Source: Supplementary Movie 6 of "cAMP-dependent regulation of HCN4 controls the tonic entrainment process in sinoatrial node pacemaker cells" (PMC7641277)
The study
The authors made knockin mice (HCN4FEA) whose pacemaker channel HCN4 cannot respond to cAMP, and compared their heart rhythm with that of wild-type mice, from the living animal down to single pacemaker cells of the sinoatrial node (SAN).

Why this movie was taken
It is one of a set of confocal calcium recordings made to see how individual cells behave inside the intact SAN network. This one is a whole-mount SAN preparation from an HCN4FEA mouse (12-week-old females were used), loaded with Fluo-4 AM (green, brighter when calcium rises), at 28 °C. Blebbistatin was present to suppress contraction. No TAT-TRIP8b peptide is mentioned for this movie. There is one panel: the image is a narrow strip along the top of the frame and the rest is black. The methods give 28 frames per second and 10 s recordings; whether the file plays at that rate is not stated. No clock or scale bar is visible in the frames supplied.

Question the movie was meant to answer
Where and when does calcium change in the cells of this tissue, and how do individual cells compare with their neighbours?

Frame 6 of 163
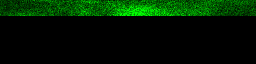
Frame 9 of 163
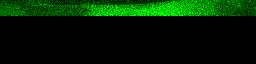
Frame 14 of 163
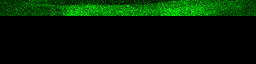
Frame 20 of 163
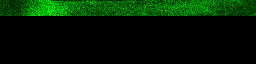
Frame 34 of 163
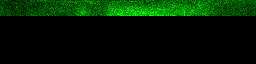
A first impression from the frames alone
The first wave may have reset the near end from in-phase to antiphase. Seen: near-end tissue brightens at frames 5-13, on the same beat as the centre and before the first wave crosses the dim tissue between them. The wave then reaches the near end around 24-25. At the next central release (33-34) the near end stays dark, and it brightens again only from 47. Later near-end rises stay in antiphase. Inference: calcium release by the arriving wave left the local stores or ryanodine receptors unready at beat 33, shifting that site by one beat. If so, a slow intracellular or cell-to-cell wave changes which beat a pacemaker region answers, a local way to disorder the network. Only one switch is seen.

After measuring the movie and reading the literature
One pacemaker patch may have switched beats
In one recording of mutant mouse pacemaker tissue, the left end of the strip released calcium with the centre on one beat and later twice on the opposite beat, but a single switch at the very start of the file cannot show that the calcium wave passing between them was the cause.

The decisive tests cannot be made on this file: there is one switch, it begins four frames after the file starts, and no voltage, store or receptor signal was recorded. So the wave-reset idea is undecided.

The strip jerks every 13-15 frames even when the bright cell is quiet, which I take as the beat of surrounding tissue. The centre releases strongly at 6 of 12 such beats, every second one, and sends slow waves both ways.

The first reader's event is present. At beat 5 a small release starts near x30 and spreads to the left edge by frames 9-10, while tissue towards the centre is dim. The central wave reaches the left edge at about 22-25. At beat 33 the near end shows only a 12-unit bump like those at its other silent beats, and at 47 it rises weakly.

The later antiphase needs correcting. Of five late rises, three (about 75, 103 and 130) are mainly waves arriving after 12-14 frames of travel. Two weak ones, at 47 and 160, came after waves that died on the way, and suggest that the near end answered the opposite beat by itself.

Could recovery from release explain this? Movie 4 gives partial support. After a large local release, 9 of 73 site-beats were large again, against 69 of 155 otherwise, fewer than in shuffled beat orders (p=0.0004), at every threshold tried and with 12 of 12 sites anticorrelated. But these sites overlap; four spaced ones give 3 of 22 and p=0.07. The commonest gap is three beats, so this is skipping, not tidy alternation. Of three late releases there, two were followed mostly by weak responses and one by a large one.

The main movie also holds evidence against a simple recovery rule. The near end released at beat 5 and again when the wave came about 14 frames later, more strongly at x22 and x30. And its response at 47, after 23 quiet frames, was weak.

The cause of the shift has a close rival. The front speeds up across x45-25 just at beat 19, so the beat may have fired that patch. Random skipping is another. Movies 1-3 and 5 give no repeat.

The paper plots fixed out-of-phase regions in Fig. 6d but no switching, and calls the waves temporally unrelated to neighbours; the centre's every-second-beat timing in this movie sits awkwardly with that. Out-of-phase release and refractoriness are known in atrial cells, and phase reversal in alternans models. What is left is a possible new setting, seen once. A longer recording with voltage, comparing arriving with failed waves, would decide it.

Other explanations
1. Beat 19 rather than the wave fired the flank (about 25%). For: the front runs about 10 px per frame across x45-25 at frames 18-20, coincident with beat 19, against about 4 px per frame across x75-55. Against: the front is continuous and reaches x5 last.
2. The frame-5 event was a one-off or random skipping (about 25%). For: n=1 at file start; Movie 4 sites skip by 1 to 6 beats. Against: the near end keeps the opposite parity from 47 to 160, though waves supply three of those five rises.
3. Travel delay only (about 20%). For: 3 of 5 late rises are arriving waves. Against: 47 and 160 are not.
4. Motion or focus artefact (about 5% for the main events). For: shift at every beat, brief flashes at x30 and x83. Against: the 9-13 and 49-53 signals outlast the shift.
5. Near end is another cell (about 50%, compatible with the others): baseline falls from about 75 to 48 below x30; no membrane marker.

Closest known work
Nearest opened: PMC9855423. Same: subcellular regions alternating out of phase, and propagating release that prolongs refractoriness and reduces the next beat's release. Differs: isolated, paced rabbit atrial cells; no flip by an arriving wave. Left as new: only the tissue (intact HCN4FEA SAN) and the possible flip, n=1.
PMC3877395 (opened): model where fluctuations set or reverse local alternans phase; it cites Rubenstein & Lipsius 1995 on premature beats eliciting phase reversal of alternans (not opened). Differs: simulated paced tissue.
PMC4290493 (opened): calcium variation among adjacent myocytes in intact mouse heart and wave spread between cells; no switch.
PMC3563653 (not opened; listing): RyR2 refractoriness and alternans in a model.
PMC9665107 (SAN local Ca heterogeneity): not in the open collection.
PMC7641277 (source, opened).

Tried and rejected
Duplicate frames and splices: none found. Motion as sole source: rejected for the long events, kept for brief flashes. Strict one-beat refractoriness: not upheld, since the near end released at beat 5 and again at 22-25. Clean alternation in Movie 4: rejected, commonest gap 3 beats. Spaced-site version of the Movie 4 test: 3 of 22 against 6.1 expected, p=0.07, not significant. Off-beat releases in Movie 4: one of three followed by a large release. Whole-field Movies 1-3: 6, 31 and 125 tiles, next-beat amplitude 1.09 vs 0.99, 1.13 vs 1.17, 1.02 vs 1.04; no consistent effect, no positive control. Movie 5: steady. Spectral peaks of the near end (27, 56, 14 frames): too few cycles.

